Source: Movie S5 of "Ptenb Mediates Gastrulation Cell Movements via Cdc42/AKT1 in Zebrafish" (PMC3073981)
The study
The authors reduce Ptenb, the counter enzyme of PI3 kinase, in zebrafish embryos by injecting a translation-blocking morpholino (tMO1), and examine cell movements during gastrulation. A standard morpholino (StdMO) is the control.

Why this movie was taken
It belongs to a transplantation experiment on lateral hypoblast cells. Donor embryos received rhodamine dextran (red, a tracer marking the donor cells) plus 10 ng of StdMO or tMO1. Their cells were moved at sphere stage into untreated or tMO1-injected hosts; host cells are unlabelled. Four confocal sequences are combined, labelled donor>host: A, STD>UT (control cells, untreated host); B, STD>MO (control cells, tMO1 host); C, MO>UT (tMO1 cells, untreated host); D, MO>MO (tMO1 cells, tMO1 host). One frame every 10 s, for about 10 min. In the matching figure the animal pole is up, the vegetal pole down, scale bars are 25 µm, and arrows mark protrusions; white arrows here were added by the authors.

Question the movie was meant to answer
Do the shape, protrusions and movement of transplanted cells vary with the donor's treatment, the host's treatment, both or neither?

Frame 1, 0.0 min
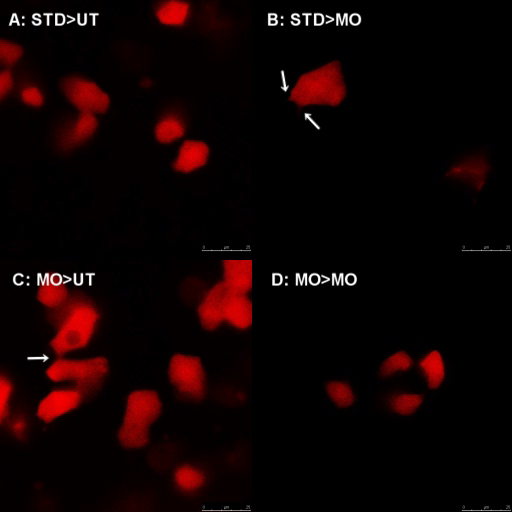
These are lateral hypoblast cells, the internalised mesendoderm that in zebrafish gastrulation moves between yolk and epiblast and converges dorsally, using actin-rich protrusions for traction on neighbours and matrix. In migrating cells generally, PI3 kinase makes the membrane lipid PIP3, which recruits Akt and Rac activators and favours protrusion; Pten converts PIP3 back to PIP2, limiting where and how long that signal lasts. Lowering Ptenb should therefore leave PIP3 signalling less restrained. The grafts ask whether a cell's behaviour follows its own Ptenb level or that of the tissue around it, since unlabelled host cells fill the dark space.

At the start, control cells in an untreated host are mostly compact, rounded or blunt-edged. A control cell in a Ptenb-depleted host is broader and angular, with fine tips at the arrows, while its neighbour looks ragged but lies partly out of the optical plane. Depleted cells in the untreated host are often elongated, and a thin process bridges two of them; the dark disc in one is probably a nucleus excluding dextran. Depleted cells in a depleted host are small and smooth, without evident protrusions. With so few cells in single sections, these differences are only suggestive, and one frame says nothing about movement.

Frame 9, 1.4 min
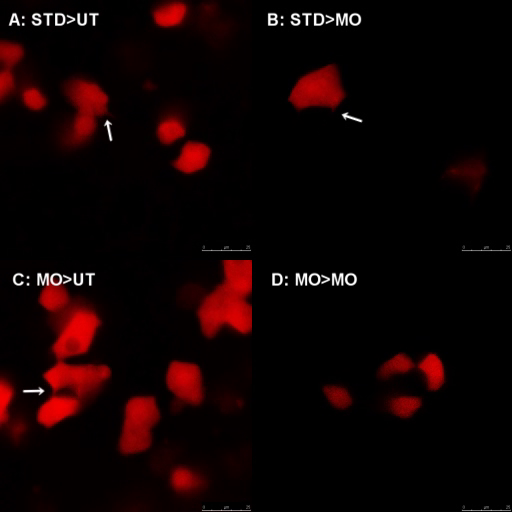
The donor cells are remodelling their edges on a scale of tens of seconds, fast enough for local actin assembly and contraction without any change in gene expression. Among depleted cells in the untreated host, the middle cell of the trio keeps its link to the upper neighbour while its blunt end sharpens, and a thin strand now spans the gap to the lower cell. These strands may be adhesive contacts pulled taut or exploratory protrusions. A rounded, bleb-like bulge at its opposite end changes shape repeatedly.

The control cell in a depleted host loses its original tips and points out a different corner beside a margin that was already slightly concave, so its protrusive site has shifted rather than fixing a leading edge. A control cell in the untreated host also shows a small spike. Among depleted cells in a depleted host, one cell narrows into a tip that closes the gap to its neighbour within about a minute. Protrusion therefore appears in every combination and does not by itself separate the treatments.

Depleted cells in the untreated host shift together about 3 µm vegetally. Without visible host cells, active migration cannot be distinguished from tissue flow or drift.

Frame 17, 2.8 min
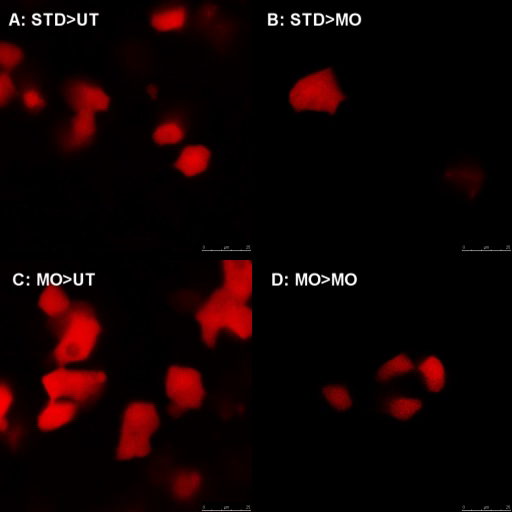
The donor cells go on remodelling in all four combinations, so neither donor nor host Ptenb depletion has abolished protrusion. Among depleted cells in a depleted host, the tip that reached a neighbour is still in place more than a minute later, so it is behaving as a lasting contact rather than a probe.

In the untreated host, the strand between the middle and lower depleted cells persists, then becomes a short, broad bridge as the gap narrows. Contractile actomyosin pulling on a cadherin adhesion could do this, although the cells could also be spreading together. A cell in the cluster nearby extends a blunt process vegetally.

The control cell in a depleted host again redistributes its edge: the concavity shallows slightly, and a fine spike appears on its side beside the earlier corner. In the untreated host the first control spike is gone, but a rounded control cell pushes out a blunt lobe near 2.4 min and largely withdraws it within about 20 s.

Depleted cells in the untreated host shift about 2.5–3 µm vegetally, roughly twice the 1–1.5 µm of most control cells, while those in D move 1 µm or less. The shift is shared within C, so tissue flow or drift could produce it and it does not yet demonstrate a migration difference.

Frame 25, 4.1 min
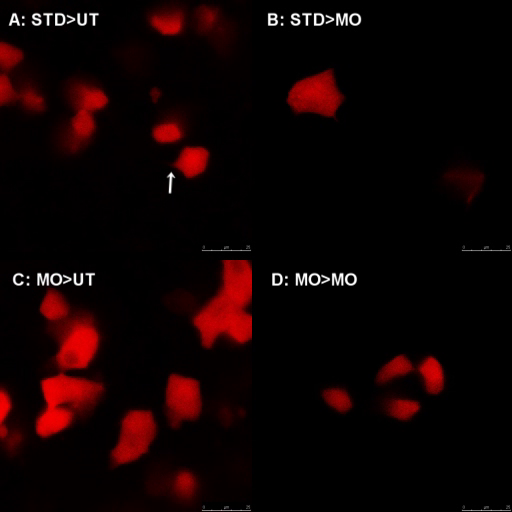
The Ptenb-depleted cells in the untreated host are still moving vegetally, mostly in step. The bodies of the two separate cells and of the trio advance about 3.5–4 µm, and only the cluster's process lags, at about 2 µm. Shared tissue flow or drift explains most of this, with some local unevenness. The lower separate cell changes its broad vegetal end into an oblique, tapered process, but the tip advances only about 2.5 µm while its rear advances 4 µm, so the cell is shortening and narrowing rather than outrunning its surroundings. Contraction of its sides could do this, or squeezing by unlabelled neighbours.

In the trio, the middle cell keeps both contacts. Its opposite tip rounds into a bead for roughly half a minute, then shrinks, as expected if a bleb swells under pressure and is retracted by a rebuilt actomyosin cortex.

The control cell in an untreated host holds the faint, arrowed process for about a minute, so such protrusions need no Ptenb depletion. The control cell in a depleted host grows a fine vegetal tip beside a renewed concavity. Depleted cells in the depleted host change little and keep their contact.

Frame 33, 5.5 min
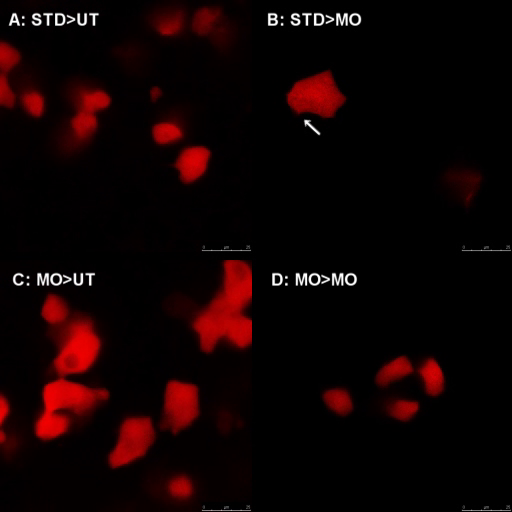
The lower separate Ptenb-depleted cell in the untreated host keeps shortening: its animal-side edge advances nearly 4 µm while its blunting vegetal tip advances only about 2 µm. The rear moves little faster than the neighbouring cell (about 3 µm) and the trio (about 2.5 µm), so what stands out is a tip held back, rather than a surge of the rear. An anchored front being compressed by general flow would fit, as would rear contraction or squeezing by unlabelled neighbours. Its neighbour grows small ragged processes at its vegetal end.

The trio's middle cell bulges at the same tip, shrinks to a point, then bulges again, which supports repeated blebbing where the cortex is probably weak.

The control cell in the untreated host shortens its lateral spike and lengthens vegetally. The control cell in the depleted host loses its vegetal tip, leaving a small arrowed corner at the opposite end of the concavity. Like the depleted cells in D, it barely travels. Most control cells in A also stay put, so vegetal displacement is now greatest in C, but local tissue flow or drift may differ between embryos.

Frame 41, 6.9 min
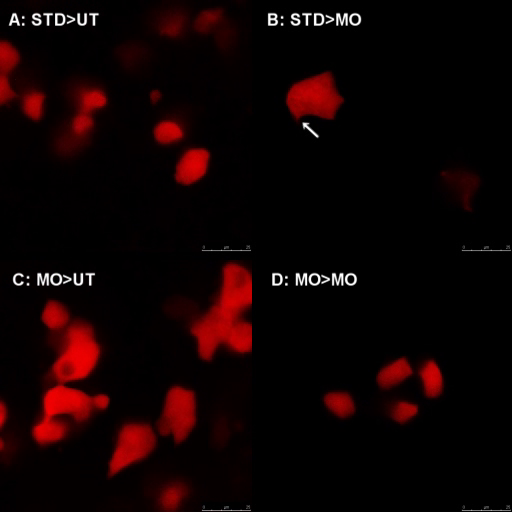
The Ptenb-depleted cells in the untreated host again travel together. The lower separate cell sharpens its tip and advances it about 4 µm while its rear follows by about 3 µm, but the trio moves 3–3.5 µm and the previously lagging cluster process 4 µm or more. The tip therefore keeps pace with its surroundings instead of pulling ahead, and shared flow or drift explains much of the travel. Its neighbour resolves its ragged vegetal end into a pointed process and a rounded lobe, the former probably actin-driven and the latter possibly a bleb.

The trio's middle cell shrinks its tip, then reinflates it into a necked bead, consistent with recurrent local cortical weakness.

The control cell in the untreated host loses its spike, briefly buds a small bleb-like knob at its vegetal end, and becomes smoothly oval. The control cell in the depleted host extends its arrowed corner into a fine tip and deepens the concavity beside it, yet its body moves only about 1 µm: protrusion is not yielding much net movement. Depleted cells in the depleted host also move about 1 µm at most, but the contact between two of them, held since the first minutes, thins until a gap reopens, so these adhesions can be released as well as made.

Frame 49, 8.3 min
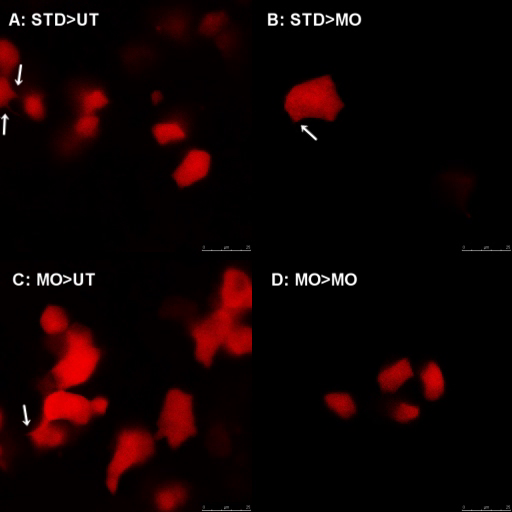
The lower separate Ptenb-depleted cell in the untreated host is now clearly front-led: its vegetal tip advances about 9 µm while its rear follows by about 3 µm, and the taper narrows into a curved process. The trio, cluster and neighbouring separate cell move only about 1.5–3 µm, so shared flow or drift cannot account for this extension. Actin-driven protrusion is likely, although host cells could be squeezing the narrow part.

In the trio, a fine spike appears on the free side of the dimming lower cell. It lies in line with an oblique process that the middle cell is sending across that cell, so it may belong to either of them. The middle cell keeps a necked bead throughout, longer than the earlier bead, so the local cortex may be slow to pull it back.

Control cells in the untreated host also become active: one extends two thin processes, both on the side facing a neighbour, and the recently oval cell turns angular again, with little net travel. The control cell in the depleted host blunts its tip to a corner, while its companion, mostly out of the optical plane, draws out a fine vegetal tail. Depleted cells in the depleted host barely change, so donor treatment alone does not predict this activity.

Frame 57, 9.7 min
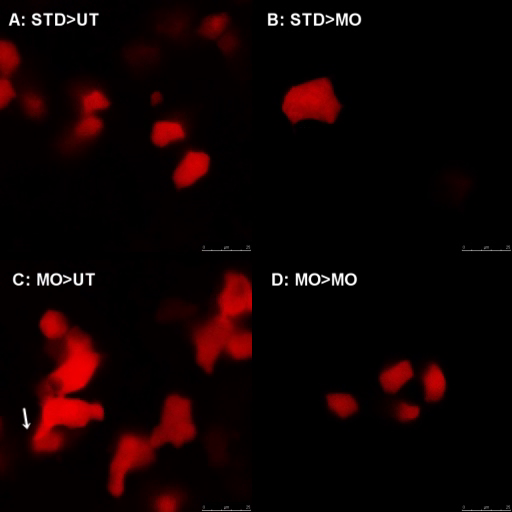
The lower separate Ptenb-depleted cell in the untreated host stops extending but keeps the length it gained: its tip blunts, and tip and rear both advance about 2 µm. The trio, cluster and neighbouring separate cell move about 2–3 µm, so the cell is again travelling with its surroundings and no rear contraction is evident yet. The neighbouring separate cell extends a lateral process until it meets this cell, probably forming an adhesive contact.

In the trio, the middle cell's bead is not retracted; its neck widens and merges with the body as a blunt process, so it may be a bleb stabilised by new cortex, or not a simple bleb. The spike beside the lower cell disappears as the middle cell's oblique process thickens across it. The upper cell's nucleus now lies at its dim vegetal margin beside the contact, rather than within the bright body.

Control cells in the untreated host withdraw their thin processes within about 40 s. The control cell in the depleted host sends out a new fine vegetal process a few micrometres long from one corner of its concavity, with little travel, and D remains quiet. Neither donor nor host treatment alone sorts these behaviours, but so few cells cannot establish an interaction.

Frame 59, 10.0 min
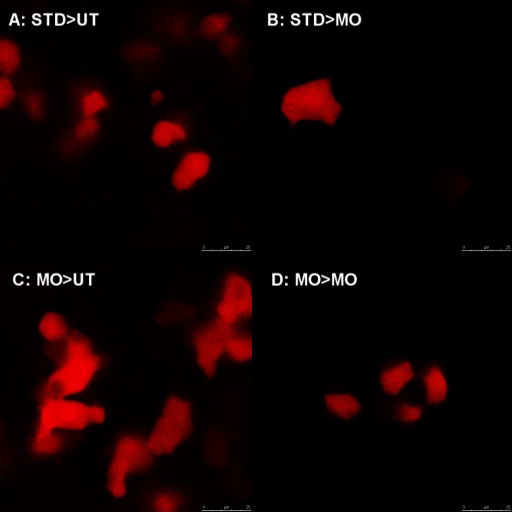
The separate Ptenb-depleted cell in the untreated host is folding its body into the process that met its lower neighbour. In 20 s, or a little more, the lobe on its opposite side withdraws, the notch between lobe and process fills, and the ragged cell becomes a smooth, oblique oval still touching that neighbour. Actomyosin contraction on the free side, pushing cytoplasm toward an adhesive contact, would explain this, although pressure from unseen host cells could also reshape it.

In the trio, the middle cell keeps its blunt process, now about half a minute after its neck widened, which favours a stabilised protrusion over a simple bleb. Travel in C is only about 1 µm.

In the untreated host, one control cell rounds its body beside a notched lateral lobe, so brisk remodelling needs no depletion. The control cell in the depleted host keeps its concavity and fine process, and group D changes little. Over the whole sequence, depleted cells in untreated tissue travel most and one of them draws out a long process, while D stays quiet, so host context may matter, but these few cells and uncorrected tissue flow cannot settle it.

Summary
Lateral hypoblast cells move by repeatedly building, anchoring and withdrawing actin-based protrusions. Ptenb normally limits PIP3, the lipid that promotes such protrusion in many migrating cells. All four donor–host combinations kept some edge activity.

Control cells in untreated hosts were mostly compact, but put out spikes at 1.4 and 4 min, a brief lobe near 2.4 min and thin processes at 8.3 min. The control cell in a depleted host stayed angular, shifting its protrusive corners; the concavity between two of them deepened from about 1.5 to 2.5 µm near 6 min, and one corner grew a fine process by 9.7 min.

Depleted cells in the untreated host kept contacts and blebbed. One shortened from about 29 to 26 µm between 2.8 and 5.5 min, then extended its vegetal tip 9 µm by 8.3 min and held that length. Depleted cells in a depleted host were smooth, except that one formed a tip that touched a neighbour by about 1 min, held it for several minutes and lost it after about 6 min.

Cumulative vegetal travel was about 21–26 µm in C, 8 µm in B, 5–8 µm in D and 0–8 µm in A.

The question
The movie answers partly. Cells in B and C showed larger sections (roughly 300–490 µm²) than the measured cells in A and D (70–240 µm²), and B was the most angular, so appearance varied with the combination of donor and host. C and D share a donor treatment but differ, as do A and C, which share a host treatment. Elongation did not sort: D cells were often as elongated as C cells, and B was not elongated. Section size also depends on where the optical plane cuts each cell, and several cells drifted in or out of it.

Protrusions do not sort either, because all four combinations made them, including A (8.3 min) and D (a contact held from about 1 to 6 min). Movement is least clear: cells in C travelled farthest, but largely together at about 2 µm per minute, so embryo-wide flow or drift may explain it. Few cells, single sections and apparently one sequence per combination preclude a firm conclusion about autonomy.

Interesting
1. The trio's middle depleted cell bulges repeatedly at one site (5.5 min), holds a necked bead (8.3 min), then keeps a blunt process (10.0 min). A bleb may be converted into a protrusion at a weak patch of cortex; normal zebrafish mesendoderm progenitors also use both blebs and actin-rich protrusions (PMC5010735), so this need not reflect Ptenb loss. I am moderately confident of recurrence, less of mechanism. Membrane and F-actin reporters, with myosin inhibition, would test it.

2. The lower separate depleted cell shortens, then extends strongly, while its rear advances steadily at about 2–3 µm per minute, close to its neighbours' rate. The front is therefore the variable part: it lags from 2.8 to 5.5 min and surges from 6.9 to 8.3 min. This could be one slow crawling cycle carried on general flow, but no separate burst of rear contraction is seen. Confidence is high for the surge, low for a cycle. Labelled host nuclei would allow flow subtraction, and PIP3 and myosin reporters would show whether front and rear signals alternate.

3. The control cell in a depleted host deepens a concave edge between two persistent corners near 6 min and then holds it. This could be a contractile arc between adhesions, or an unlabelled host cell pressing in. I am sure of the shape, unsure of the cause. Host membrane labelling and laser cutting of the edge would separate these.

